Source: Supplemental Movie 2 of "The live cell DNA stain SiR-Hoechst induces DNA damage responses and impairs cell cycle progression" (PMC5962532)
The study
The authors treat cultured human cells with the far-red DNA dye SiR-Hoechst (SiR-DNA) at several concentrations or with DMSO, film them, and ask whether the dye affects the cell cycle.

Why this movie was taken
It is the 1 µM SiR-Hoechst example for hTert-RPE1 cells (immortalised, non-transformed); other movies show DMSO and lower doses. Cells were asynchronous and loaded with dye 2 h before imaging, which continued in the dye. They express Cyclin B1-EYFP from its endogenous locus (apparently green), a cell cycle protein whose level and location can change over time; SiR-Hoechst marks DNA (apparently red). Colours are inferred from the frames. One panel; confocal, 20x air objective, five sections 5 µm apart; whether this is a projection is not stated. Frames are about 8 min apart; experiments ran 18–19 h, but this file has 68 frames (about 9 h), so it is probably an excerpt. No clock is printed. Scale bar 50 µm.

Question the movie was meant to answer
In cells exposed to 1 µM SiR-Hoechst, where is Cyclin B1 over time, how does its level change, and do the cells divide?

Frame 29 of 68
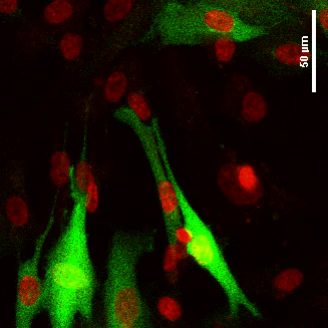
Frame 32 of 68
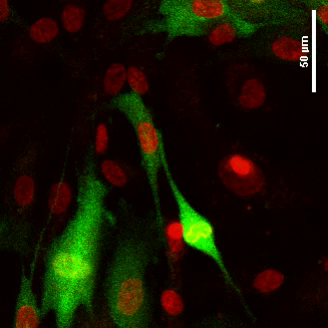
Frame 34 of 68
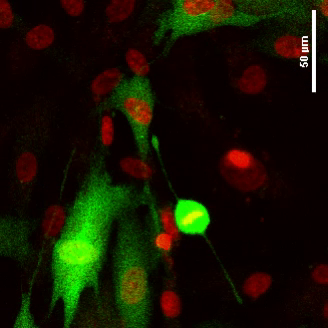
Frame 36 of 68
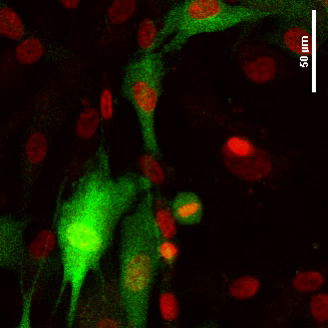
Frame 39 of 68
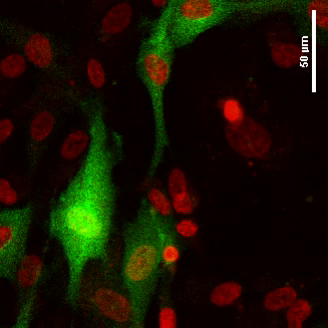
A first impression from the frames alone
Cyclin B1 is lost from cytoplasm first and nucleus second, without mitosis. Seen: the nucleus stays oval and uncondensed while Cyclin B1 concentrates in it. The cytoplasm then dims (about 48-54) while the nucleus still stands out, and the nucleus fades by about 59-61, leaving one nucleus and no plate or rounding. Bright neighbours argue against bleaching. Known: p53-p21 can hold Cyclin B1 in the nucleus before APC/C-Cdh1 destroys it in G2. Inference: this is G2 exit. The nucleus does not brighten as the cytoplasm empties, so destruction may start in the cytoplasm, or import may be balanced by nuclear destruction. Near-saturation and cell thinning limit this.

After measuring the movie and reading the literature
Cyclin B1 lingers in nucleus without division
In one cell exposed to a DNA dye, the division protein Cyclin B1 gathered in the nucleus and then disappeared without the cell dividing, fading from the cytoplasm about 20 minutes before the nucleus, a sequence already visible in a row of still images in the source paper.

What cannot be tested comes first. This movie has no proteasome or APC/C inhibitor, no export block, no p21 stain and no unsaturated stack. It cannot show what destroys Cyclin B1 or where destruction starts.

What is seen, in the 1 cell named: an oval, uncondensed nucleus persists while bright Cyclin B1-EYFP concentrates in it. From about frame 46 the cytoplasm dims, the nucleus stands alone by frames 53-55, and it is dark by frame 59. Cytoplasm reaches half-loss 16-25 minutes, 2-3 frames, before the nucleus across a range of assumed black levels and plateaus. Neighbours brighten meanwhile, excluding bleaching. Nuclear pixels are clipped, over half of them in several frames before 42, so an early nuclear rise could be hidden and early import or thinning is possible. But the nucleus itself then empties, so movement alone cannot explain the loss.

G2 exit by destruction without mitosis is the best inference, and it is what the authors say of this very movie. p21 and APC/C-Cdh1 are borrowed from etoposide-treated RPE cells and fixed-cell p21 data.

Whether destruction starts in the cytoplasm stays open. With constant exchange, cytoplasm-only destruction fits better than nuclear-only (0.023 against about 0.10). If export falls as destruction begins, nuclear-only and uniform destruction fit well, though nuclear-only worsens at the largest assumed cytoplasm (0.049). I prefer retention because nuclear accumulation is seen, but the fits do not choose.

In movie 3 (0.5 uM) three more cells lose Cyclin B1 without dividing. Cytoplasm leads in 2 of 3: L by 14-21 and U by 9-11 minutes; R is a tie. Only L has a nucleus clearly brighter than its cytoplasm throughout. Across both movies cytoplasm leads in 3 of 4 cells, too few for a rate. A scan that recovers the target and L finds no such persistent nucleus in the 0.25 uM or U2OS movies. The DMSO movie lacks a DNA channel and was only viewed.

The source paper's Figure 1a prints the sequence: nucleus with weak cytoplasm at 09:45, nucleus alone at 10:47, dim at 11:10, gone at 11:41. Figures 2, 3 and S2 plot other readouts. The text does not comment on the order. In mitosis the reported order is the reverse, chromosomes and spindle first, but at a different stage.

Verdict: a real, ordinary instance of the paper's own result. Only the size and variability of the lag, in 4 cells, is added, and a paper I could not open (PMC4615111) may already hold it.

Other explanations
(1) Destruction begins or is faster in cytoplasm: about 25%. For: cytoplasm-only fits (0.023) without any transport change; movie 3 cell U loses cytoplasm 9-11 min before nucleus though its nucleus is dimmer than cytoplasm (ratio 0.76 at frame 27, 1.09 at frame 57). Against: retention models fit as well; cell R shows no lag. (2) Import or thinning alone, no destruction: under 5%; the nucleus empties too. They may explain part of the early cytoplasmic fall (frames 40-47). (3) Mitosis missed between frames: under 2%; real divisions in the same movie show plates and daughters. (4) Bleaching, gain or focus: under 3%; neighbours brighten, nuclear SiR signal steady. (5) Display clipping exaggerates the lag: partly true; lag shrinks but persists at 16-22 min with offset 20 in the target and 14 min in L. (6) Dying cell: unlikely; no condensation or fragmentation, short follow-up.

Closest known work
Nearest: PMC5962532 (source, opened): same cells, dye and event, with the order visible in Fig 1a. Left as new: only the size of the lag and its variation, from 4 cells. PMC5418196 (opened at passages): RPE cells with endogenous Cyclin B1-eYFP after etoposide; nuclear accumulation then APC/C-Cdh1-dependent degradation, timed in single cells. Differs in damaging agent; passages read do not compare the compartments. PMC11445581 (opened at passages): in RPE1 mitosis Cyclin B1 goes first from chromosomes, spindle and centrosomes, later from cytoplasm; reverse order, different stage. PMC4615111 (tried, not in open collection): known only through its citation in PMC5418196; it may already contain the compartment traces. PMC10338338: search result only, not opened.

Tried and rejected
First two-compartment fits used a local optimiser with unphysical optima; replaced by bounded global fits (the last of 24, q=2 retention free, did not finish). My earlier statement that movie 3 cells U and R lack any nucleus-last phase was too strong: U does lag by 9-11 min. R's early segmentation (frames 37-43) includes a neighbour and was not used. Two other long tracks in the main movie's scan are not repeats: a condensed, probably dead, body (frames 7-12) and a dim cell that had not clearly lost Cyclin B1 by frame 59; one in movie 3 (from frame 83) is not followed to loss. Bleaching, missed mitosis and pure import were tested and rejected as sole causes.

